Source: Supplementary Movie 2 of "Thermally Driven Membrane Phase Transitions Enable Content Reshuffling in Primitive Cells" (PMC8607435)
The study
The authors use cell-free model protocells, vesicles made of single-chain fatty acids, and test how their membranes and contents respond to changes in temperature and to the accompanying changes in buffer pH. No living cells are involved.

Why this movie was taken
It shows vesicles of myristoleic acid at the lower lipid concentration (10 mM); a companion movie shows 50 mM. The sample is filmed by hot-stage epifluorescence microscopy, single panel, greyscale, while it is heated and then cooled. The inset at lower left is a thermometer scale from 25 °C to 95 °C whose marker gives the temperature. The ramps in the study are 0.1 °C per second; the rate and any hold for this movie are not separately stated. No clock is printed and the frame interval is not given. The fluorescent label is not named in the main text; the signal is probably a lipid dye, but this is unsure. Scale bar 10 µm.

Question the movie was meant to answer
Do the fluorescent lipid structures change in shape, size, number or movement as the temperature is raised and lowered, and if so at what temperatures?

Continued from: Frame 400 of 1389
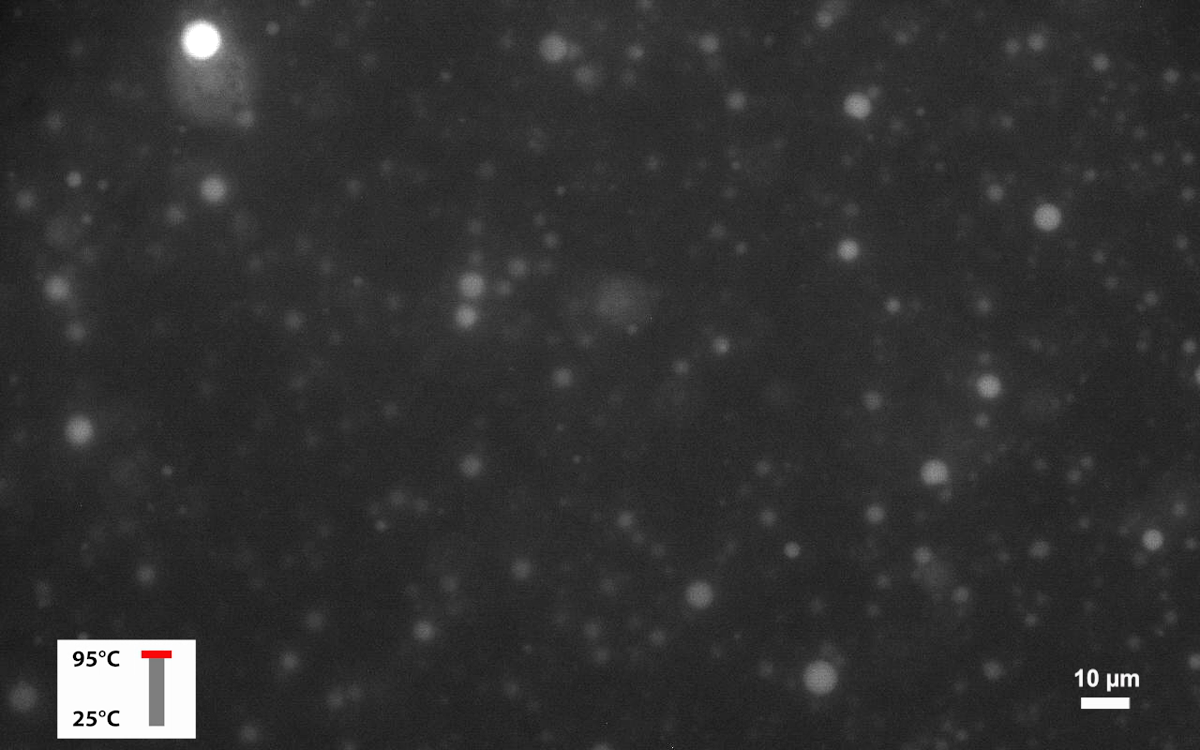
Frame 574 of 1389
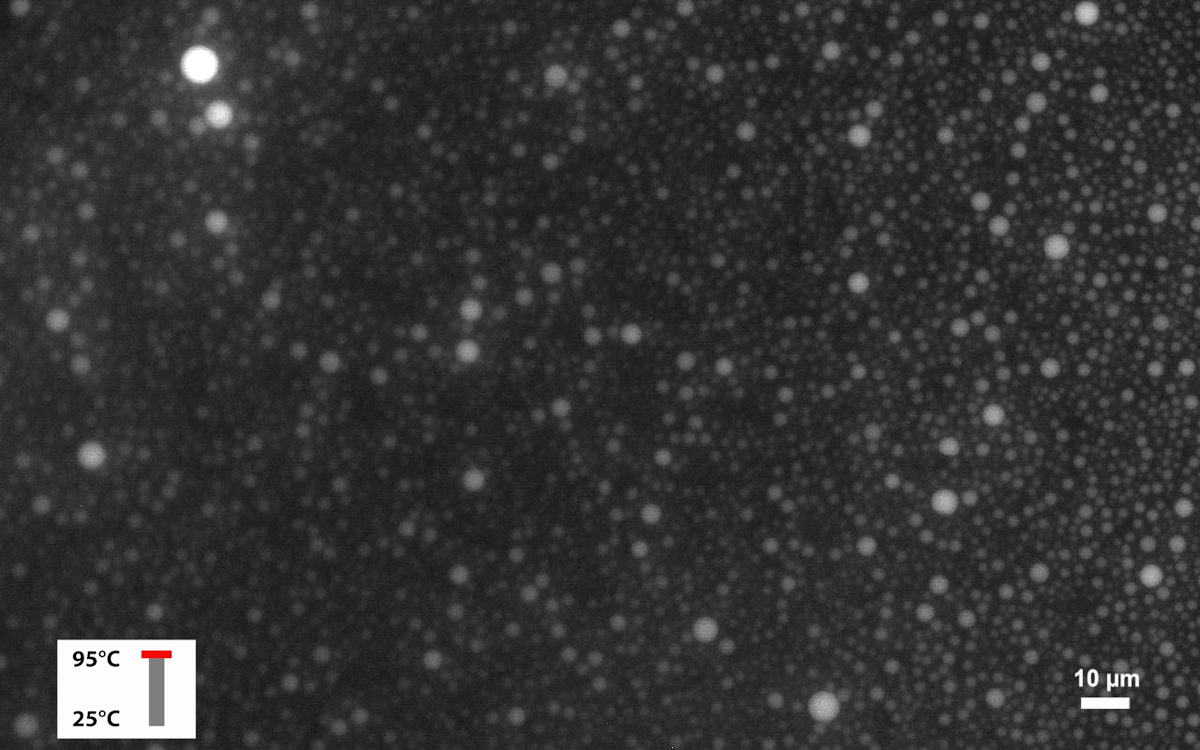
Held at 95 °C, myristoleic acid builds a dense population of small, round, oil-like droplets at the focal plane. Bodies about 1–2 µm across accumulate gradually, earliest and most densely toward the right, where roughly 350 resolvable bodies become about 800 before levelling off, while the larger spheres stay recognisable. Their shared focus suggests that buoyant droplets are collecting against the upper glass. Sharpness improves over the same period, so better focus contributes, and new droplets condensing from small vesicles or dissolved lipid could too; the frames cannot separate these.

The faint patches beside the brightest body and near the centre are each replaced at once by a compact sphere of about 4–5 µm. They follow the contraction seen in earlier discs, so deeper droplets have probably come into focus.

The common drift runs at about 0.3 µm per frame, then the whole field jumps back by about 11 µm and motion almost ceases. Such a jump is probably a stage movement, so the stop is not evidence of settling.

Despite the crowding, small droplets remain separate and the stacked pair moves apart by about 2 µm. Residual ionised acid at their surfaces probably makes them repel, slowing coalescence.

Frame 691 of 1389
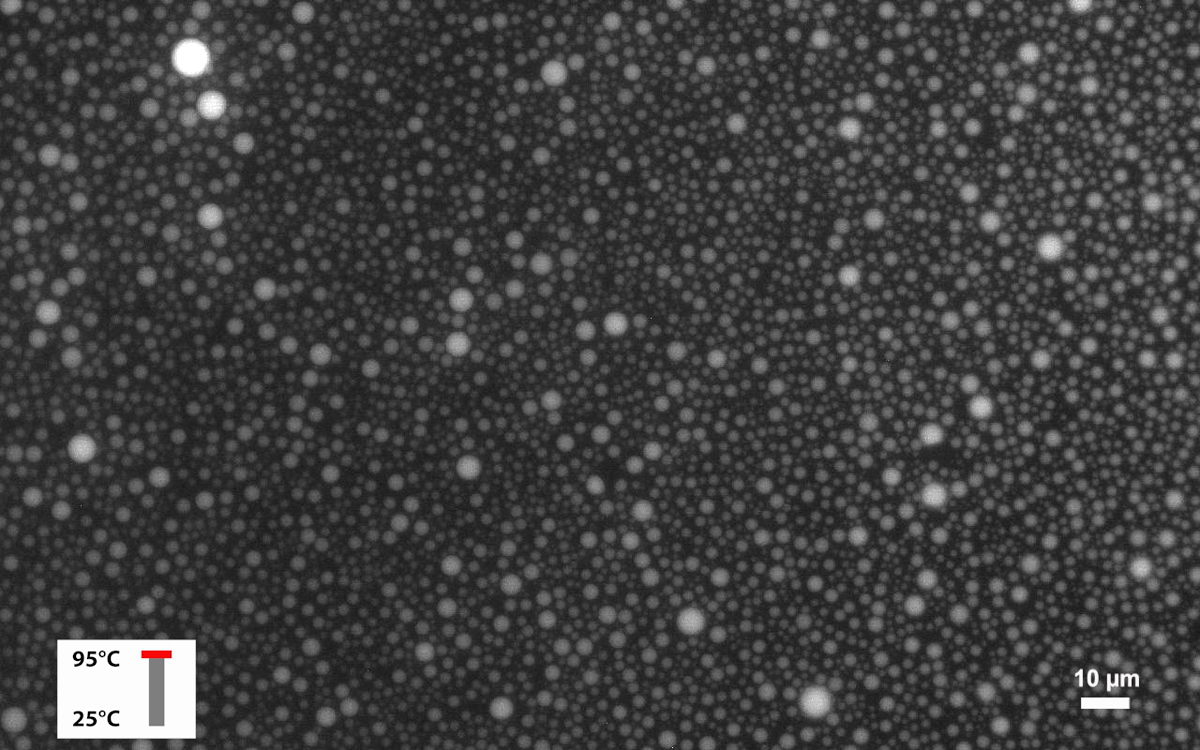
Myristoleic acid stays in oil-like droplets at 95 °C, and the population now seems to be coarsening. Toward the right edge, where focus was already good, the smallest droplets gradually give way to fewer, slightly larger ones, from about 1–2 to 2–2.5 µm. Dark gaps open beside some bodies, as expected when neighbours merge and the merged droplet covers less area. One bright sphere on that side later brightens and shifts nearly 1 µm relative to its neighbours, fitting absorption of a small droplet, though the join is not seen. Monomer exchange from small to large droplets could also contribute.

Most larger spheres keep their size, and the stacked pair stays separate, so coalescence remains slow, probably limited by repulsion between ionised surface headgroups.

The crowded small droplets elsewhere sharpen almost at once as haze drops, indicating refocusing rather than sudden formation. The earlier note's right-sided gradient was therefore at least partly uneven focus.

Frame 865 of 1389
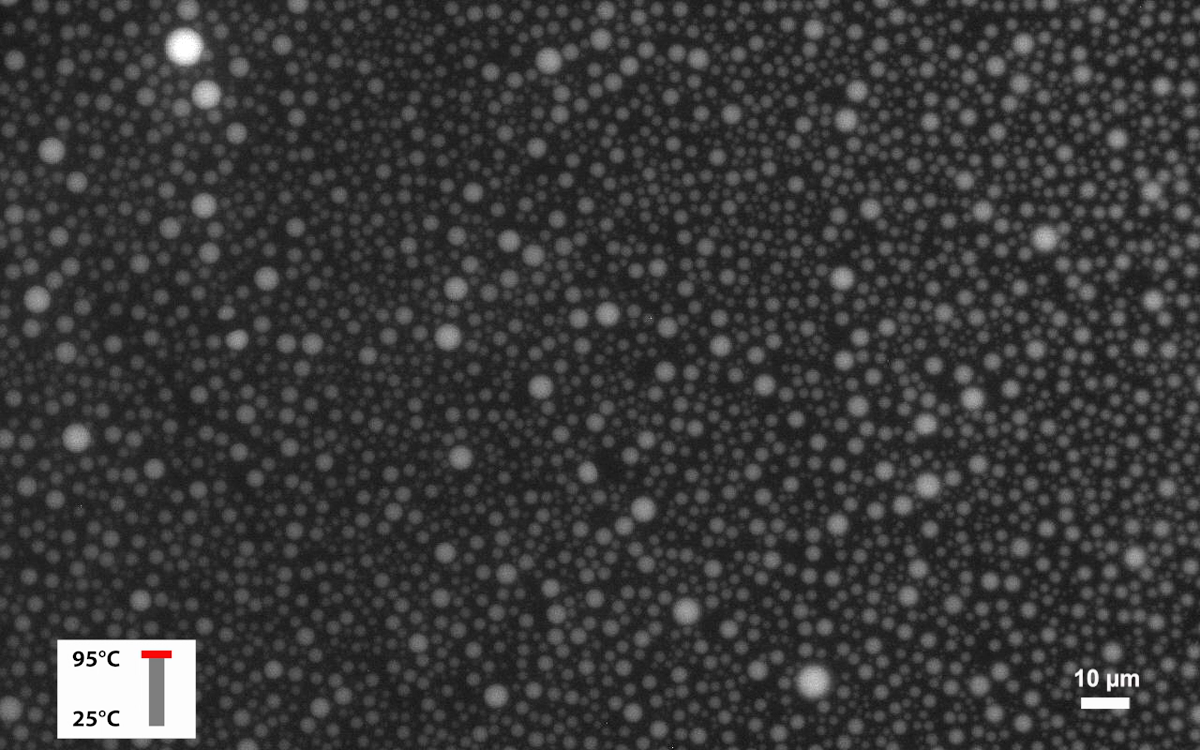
Myristoleic acid droplets keep coarsening at 95 °C, and coalescence now has stronger support. Near the left edge, a touching pair of about 4 and 3 µm gives way early to one sphere of about 5 µm. It sits almost midway between their expected positions after drift, and its volume roughly fits their sum. Later, the large sphere low in the field jumps about 2 µm relative to its neighbours and enlarges slightly, probably after absorbing a droplet just above it. Neither join is caught in progress.

Across the centre and right, small droplets gradually thin out while more medium-sized ones appear between them. Merging lowers total oil–water interface; monomer exchange could still contribute, but would not explain the sudden displacements. The stacked pair left of centre remains separate, so a barrier, perhaps headgroup repulsion, still slows fusion.

Many bright spheres dim without shrinking clearly, which fits bleaching or changing focus better than lipid loss. A small, uneven body appears late on the left, probably arriving from another depth.

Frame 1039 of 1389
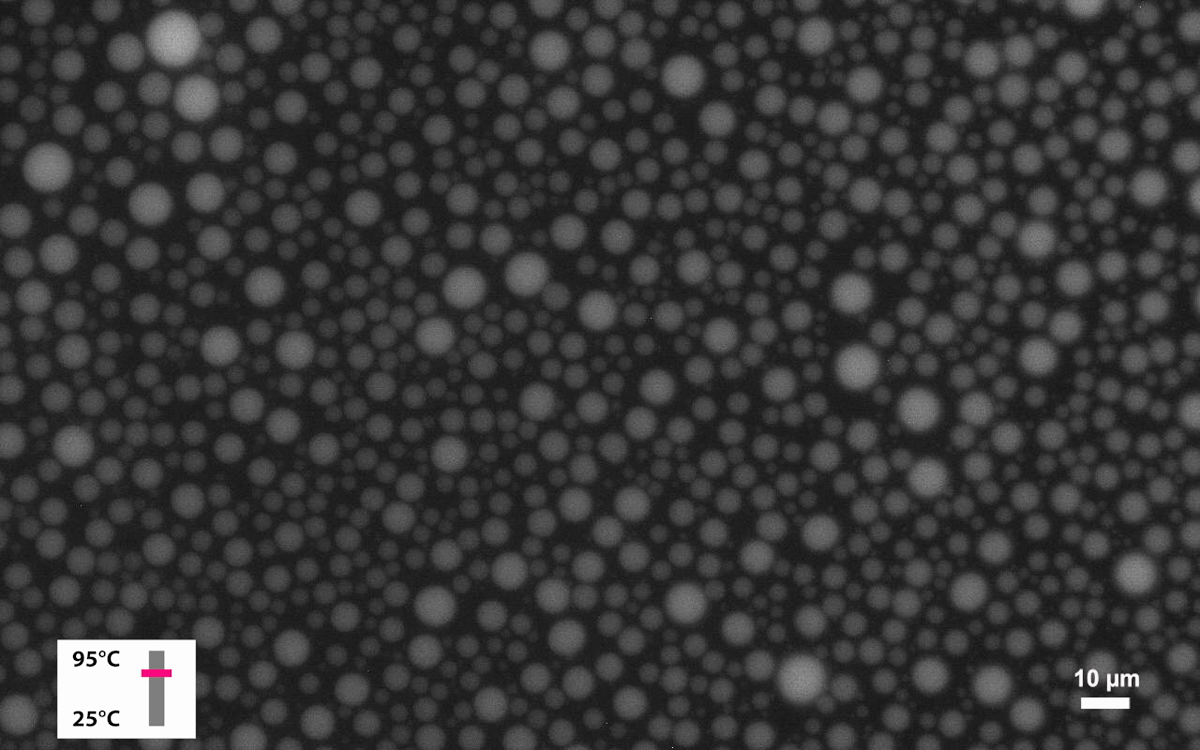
Cooling triggers a much stronger transformation than the preceding hold: myristoleic acid droplets enlarge and coalesce across the field. They change little as the marker leaves 95 °C, then coarsen abruptly between about 87 and 82 °C, when their number toward the right halves and their median diameter grows from about 2.4 to 3.7 µm. Coarsening continues more slowly to about 76 °C. Toward the right, two touching droplets of about 6–7 µm give way to one of roughly 9 µm midway between them, as a merger would predict. Another body there looks oval near 85 °C, then round, possibly a fusion in progress.

Coalescence alone should shrink total covered area, yet coverage rises from about 36 to 40% and the volume implied by the diameters nearly doubles, while total fluorescence stays about constant. The brightest grows from about 7.7 to 11.6 µm and dims, shifting as it grows, so a merger probably contributes. Water uptake by increasingly ionised lipid, diluting the dye, could explain the extra volume; flattening on glass, droplets too small to resolve or some defocus could contribute. The temperature roughly matches rounding on heating, suggesting a related phase transition, but membranes have not visibly reappeared. The pair left of centre still resists fusion despite both members growing.

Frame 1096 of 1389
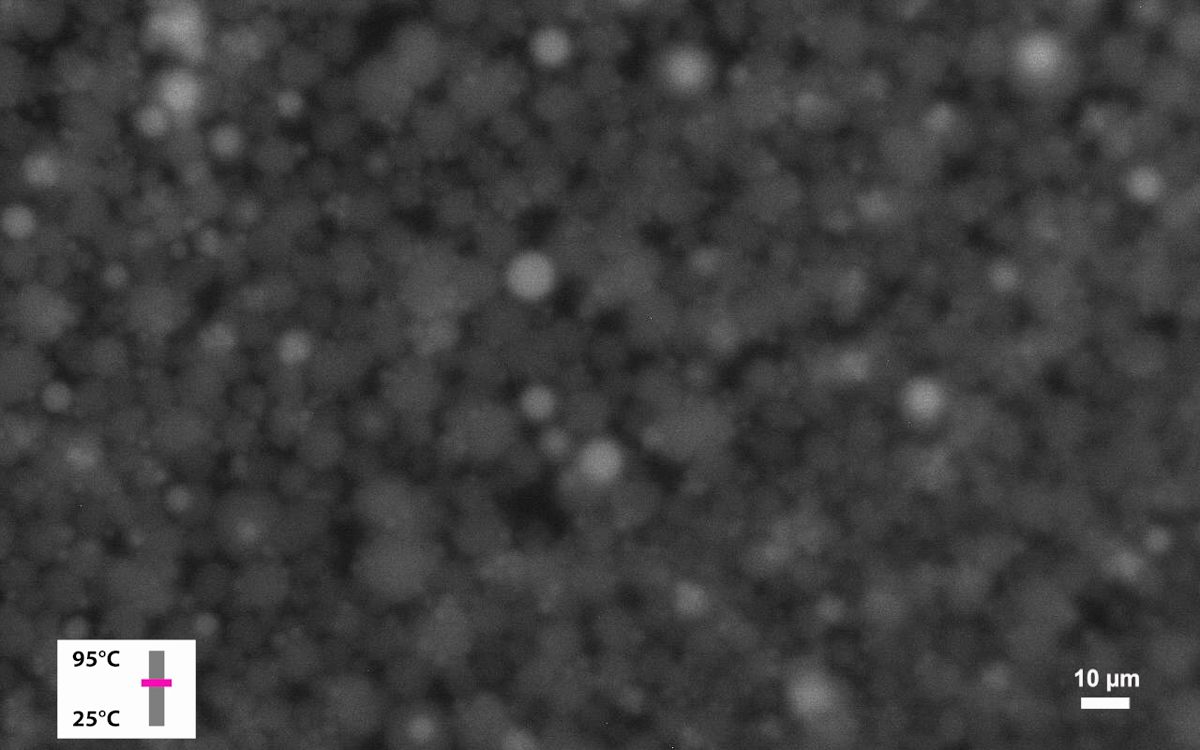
Myristoleic acid now leaves the compact droplet state. From about 76 to 70 °C the droplets only coarsen slowly: right of centre, adjoining droplets give way to larger single ones. Then, at roughly 69–67 °C, most are replaced by broad, faint bodies that pack the field by about 66 °C, some with irregular outlines. This fits oil taking up water and reorganising into bilayers as falling temperature and rising pH ionise more headgroups. A swollen, lipid-poor droplet phase could look similar, including a sponge phase of connected bilayers, which forms droplets in another surfactant (PMC6381169); no membrane rims are resolved.

The focus shifts as the change begins and again at the end, but a sphere of about 10 µm near the centre stays sharp in between while its neighbours fade and spread, so focus alone is a poor explanation. The remaining bright spheres are probably unconverted oil, perhaps slowed by their size. The main change comes about 12–16 °C below rounding on heating, suggesting hysteresis. The enlargement at 87–82 °C was therefore probably oil growth rather than the same transition reversing.

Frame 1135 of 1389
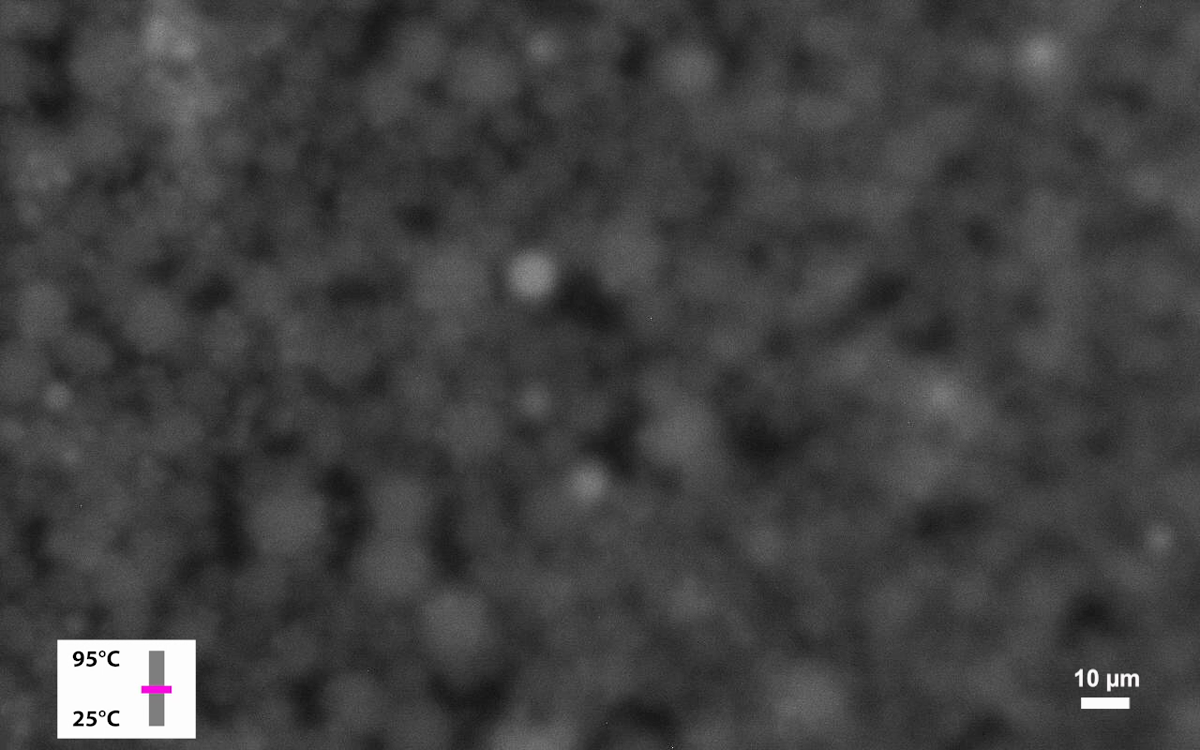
Myristoleic acid now occupies two distinguishable states, and the dilute one is gaining. From about 65 to 59 °C, refocusing reveals mostly smooth, filled, rimless discs packed together, so the irregular outlines in the previous note were partly blur. These bodies resemble swollen, water-rich lipid droplets more than thin-walled vesicles, although dense multilamellar vesicles remain possible.

They still behave like fluids. The faint body just right of the persistent bright sphere near the centre enlarges abruptly to about 16 µm and shifts, as coalescence would predict, though the join is not seen.

Several bright spheres dim or shrink. One right of centre narrows steadily from about 8 to 6 µm against a broad faint disc while staying equally bright and sharp, which fits lipid leaving it better than simple overlap. Oil may be hydrating from its surface or passing lipid to the dilute phase as falling temperature and rising pH increase ionisation. The central bright sphere remains roughly 10–11 µm, so conversion is uneven. The final haze at about 59 °C is defocus, not dissolution.

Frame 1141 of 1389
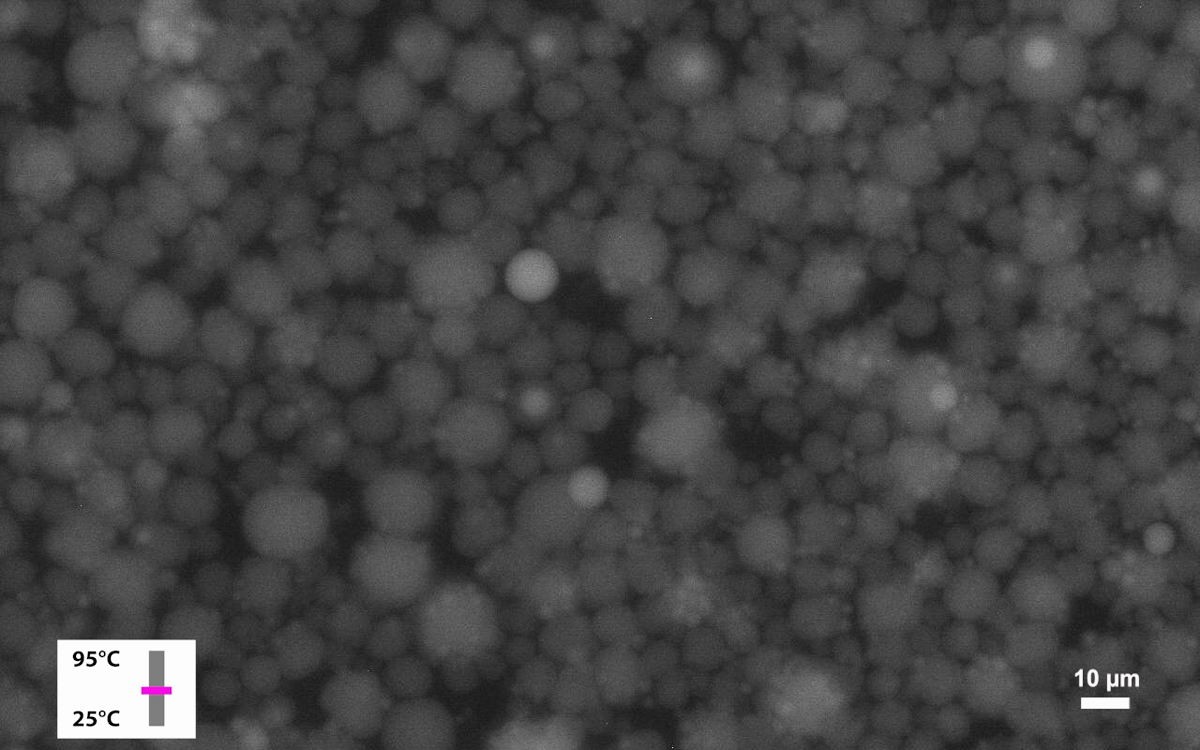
Myristoleic acid keeps both populations at about 58 °C, the few bright, probably oil-rich spheres and the many dilute, swollen bodies, with no clear conversion or fusion while the temperature barely falls. The focus moves to another depth and back, showing that the assemblies are layered: larger discs and fine specks sharpen at one depth, then the bright spheres and crowded small discs at the other.

The bright core right of centre fades while the broad disc behind it sharpens slightly off-centre, so the two probably overlap at different depths, or the core sits at one face of the disc. That geometry does not cancel the core's earlier shrinkage, because it returns at about 5.6 µm when focus is restored. The mottled patch near the upper left likewise resolves into smooth, round bodies, so its texture need not mean lipid remodelling.

The dilute bodies remain filled and rimless, and two large ones toward the lower left touch without fusing. Hydrated droplets or dense multilamellar vesicles still fit, and some repulsion or interfacial barrier probably slows coalescence. The central sphere measures about 10–11 µm in sharp focus, so it shows no sign of shrinking.

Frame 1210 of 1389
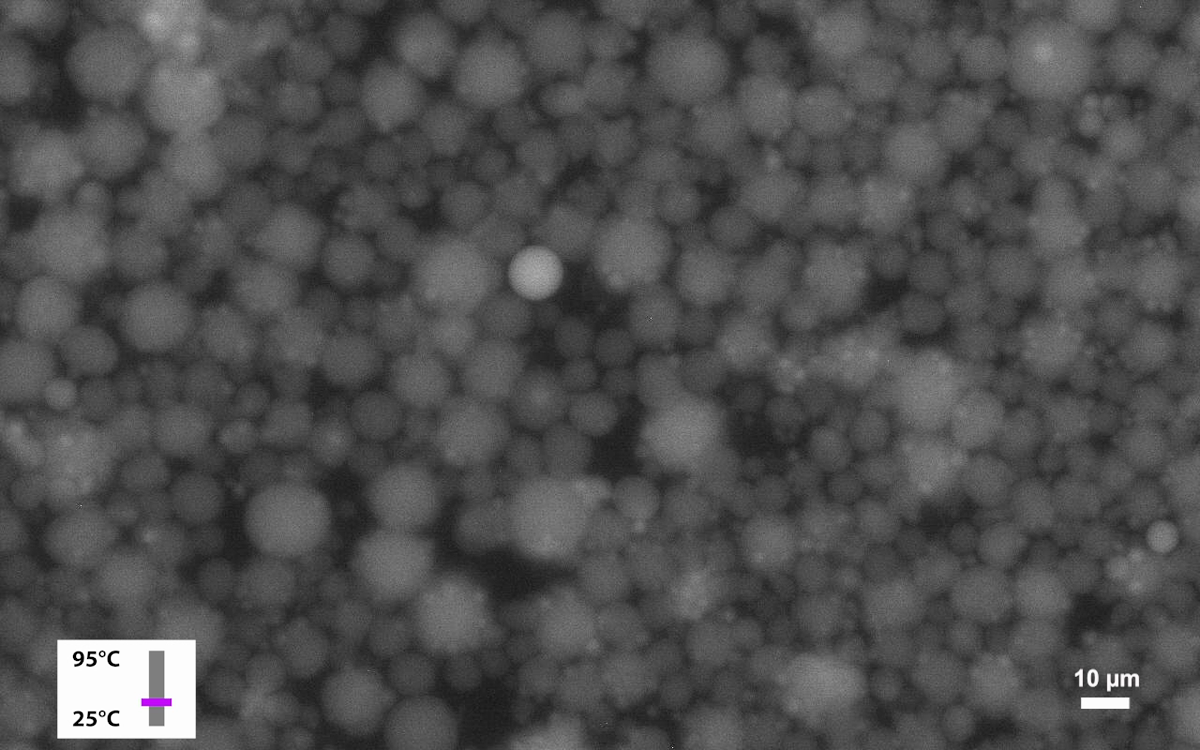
Myristoleic acid continues to leave the bright, probably oil-rich state as the sample cools from about 58 to 46 °C. The sphere beside the large dilute body below centre shrinks from roughly 8–9 to 6–7 µm, then becomes a faint, irregular remnant, while that body brightens. The bright core right of centre keeps narrowing, from about 5.6 µm to under 3 µm, and one near the top also fades gradually, each within or beside persistent discs. Because neighbouring discs stay sharp, lipid transfer or hydration explains this better than refocusing.

Rising ionisation probably favours the water-rich phase, with smaller spheres exhausted sooner. Yet a 6–7 µm sphere near the right edge survives alongside the central 11 µm one, so size is not the only control.

Dilute bodies still coalesce, probably: early on, a dark gap opens beside the large body below centre, and the patchy material near the upper left gives way to a rounded disc of about 16 µm. Neither join is seen, and no thin-walled vesicles are resolved.

